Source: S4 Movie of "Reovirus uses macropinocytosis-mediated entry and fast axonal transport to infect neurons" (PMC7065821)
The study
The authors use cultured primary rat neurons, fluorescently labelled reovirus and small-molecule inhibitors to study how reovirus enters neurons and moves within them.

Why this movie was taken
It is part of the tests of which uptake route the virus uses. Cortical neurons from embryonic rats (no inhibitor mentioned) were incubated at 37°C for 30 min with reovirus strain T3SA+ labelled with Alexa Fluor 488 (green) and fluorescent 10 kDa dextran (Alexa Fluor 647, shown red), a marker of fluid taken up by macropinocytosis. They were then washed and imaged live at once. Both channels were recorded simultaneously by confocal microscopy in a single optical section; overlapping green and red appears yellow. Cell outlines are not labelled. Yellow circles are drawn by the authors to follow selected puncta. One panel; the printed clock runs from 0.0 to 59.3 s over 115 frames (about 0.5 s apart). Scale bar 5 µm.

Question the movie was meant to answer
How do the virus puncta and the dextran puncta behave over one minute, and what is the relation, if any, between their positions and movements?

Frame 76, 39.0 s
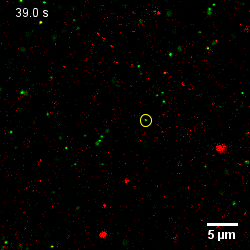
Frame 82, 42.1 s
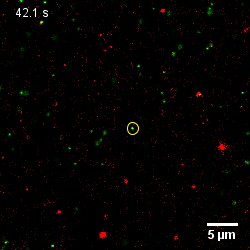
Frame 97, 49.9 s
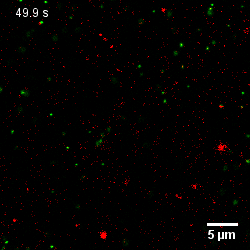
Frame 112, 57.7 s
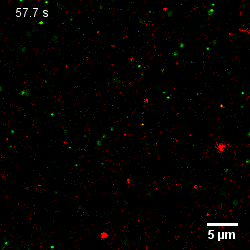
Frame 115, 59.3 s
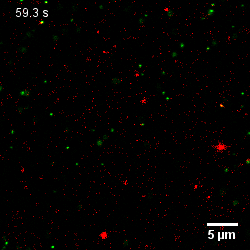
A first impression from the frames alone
Parked virus shifts, or changes places with the traveller, when the third shared carrier goes through. Seen: the lower punctum holds nearly constant spacing from its upper neighbour for tens of seconds. Between 52.0 and 54.1 s the third virus-dextran carrier crosses this spot. Afterwards the lower position is empty and a virus sits roughly 0.9 µm away toward the side the carrier came from, staying there to the end, while the upper punctum has not moved. Inference: either the passing carrier displaced or freed the parked endosome, or the identities swapped: the parked punctum, which has intermittent dextran, left and the newcomer stopped. A swap would change the reading of the third carrier's continuous path and of which virus holds dextran.

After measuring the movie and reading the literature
Parked virus shifts before another virus reaches it
One virus resting in a nerve-cell culture did shift about 0.9 µm as another virus came by, but it set off before that virus reached it and against its direction, and it had also moved earlier with nothing seen passing, so a knock or a change of places is unlikely, although a link with passing traffic cannot be ruled out from one event.

The first reader saw a parked virus change position as a virus-dextran carrier went by, and proposed that the carrier displaced it or that the two swapped. The shift is real, in one event. The proposed causes do not fit; a looser link with passing traffic cannot be tested here.

With stage drift removed (17 static puncta), the lower punctum holds within 0.05-0.07 µm over frames 70-100. It then makes steps of 0.23 and 0.41 µm, against a largest parked step of 0.18 µm, reaches 0.96 µm at frame 106 and creeps back to 0.54 µm by the end. The upper punctum stays.

The order of events argues against a push. The virus is already moving at frame 102, with the carrier 1.97 µm away, and has covered 0.59 µm by frame 103, with the carrier still ahead. It travels against the carrier, whose line lies about 1 µm to the side and crosses the upper punctum.

Nor did they swap. The lower spot stays separate and keeps its green signal (904, then 951), about twice the carrier's, while the dextran leaves with the carrier. An exchange with the equally bright upper punctum, merged for one frame, cannot be excluded by green alone.

This virus also moved earlier along nearly the same line. Of 4 starts seen, 2 (frames 8 and 31-32) have no visible passer. The other 2 do: the creep from frame 22 begins as another virus goes through, and the index shift accompanies the carrier. The first trip was under way when the movie began, beside the first circled carrier. Of 5 passes at this spot, 3 caused no new move.

A wider count also speaks partly against coincidence. In S4, shifts fall in 9 of 17 pass windows against 52 of 800. Across the 11 events at 2 µm, inspection finds 6 tracking errors or movers, 3 unclear, 1 other departure and the index event. In S1 there is no excess: 1 of 88 against 131 of 2445, though that linking was not checked by eye.

The best reading, about 75%, is an independent short run; motors and tracks are inferred. The paper reports pausing and plots it in Fig 5E, without this event. Pauses, reversals and passing of axonal organelles are established. The finding is ordinary unless a no-contact effect, about 10%, is real.

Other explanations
(a) Contact collision or drag, 4%. For: close in time. Against: starts before contact, opposite in direction, carrier line about 1 µm to the side.
(b) Lower virus left and newcomer stopped, under 2%. Against: green unchanged and about twice the carrier's, dextran leaves with the carrier, spot separate in every frame 101-105.
(c) No-contact effect of the passer (deformed neurite or bundle, shared membrane, unlabelled large cargo), about 15%. For: 2 of 4 visible starts accompany a passer; uncleared S4 excess. Against: 3 of 5 passes at this spot without a new move; upper punctum unmoved though directly crossed; no excess in S1.
(d) Drift, noise or overlay, under 1%: drift removed, steps exceed parked maximum, no circle in these frames.
Separate from the shift: an exchange between carrier and UPPER punctum while merged in frame 104, about 5%. Green cannot exclude it (538 and 512) and distance alone slightly favours it (summed squares 1.56 against 2.61 µm²); steady dextran travel favours simple passing.
The remainder, a few percent, is unassigned.

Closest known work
Nearest opened: PMC9718525 (passages): axonal organelles in vivo pause, change direction, overtake and pass each other. Same behaviour; other cargo, no parked cargo set moving by a passer.
PMC10645962 (passages): head-on collision turns a moving vesicle in COS-7 cells; here motion precedes contact and the mover was parked.
PMC6823667 (review, passages): reversals by opposing motors, obstruction by stationary cargo; it lists Che et al. 2016 (PMC4695265, tried, not available) on cargos slowing at stationary organelles.
PMC7065821 (source, passages): pausing and resuming of reovirus.
Abstract only: PMC9845747 (stop-and-go, bidirectional endosomes), PMC6256031 (single reovirus tracking).
Left as new: nothing established; only the possibility that a passer sets a parked virus moving without contact.

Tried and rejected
Contact displacement (timing, direction, offset). Swap with the lower punctum (green, dextran). Drift. First pass/shift count missed the index event and was rerun until it found it; the S4 excess was then audited by eye and is only partly explained. Withdrawn from my first version: that the first trip (frames 3-11) was wholly free of a passer. One script stopped with an error after frame 67, so distances for frames 68 onward come from checks. No report of parked cargo moved by passing cargo found in checks.

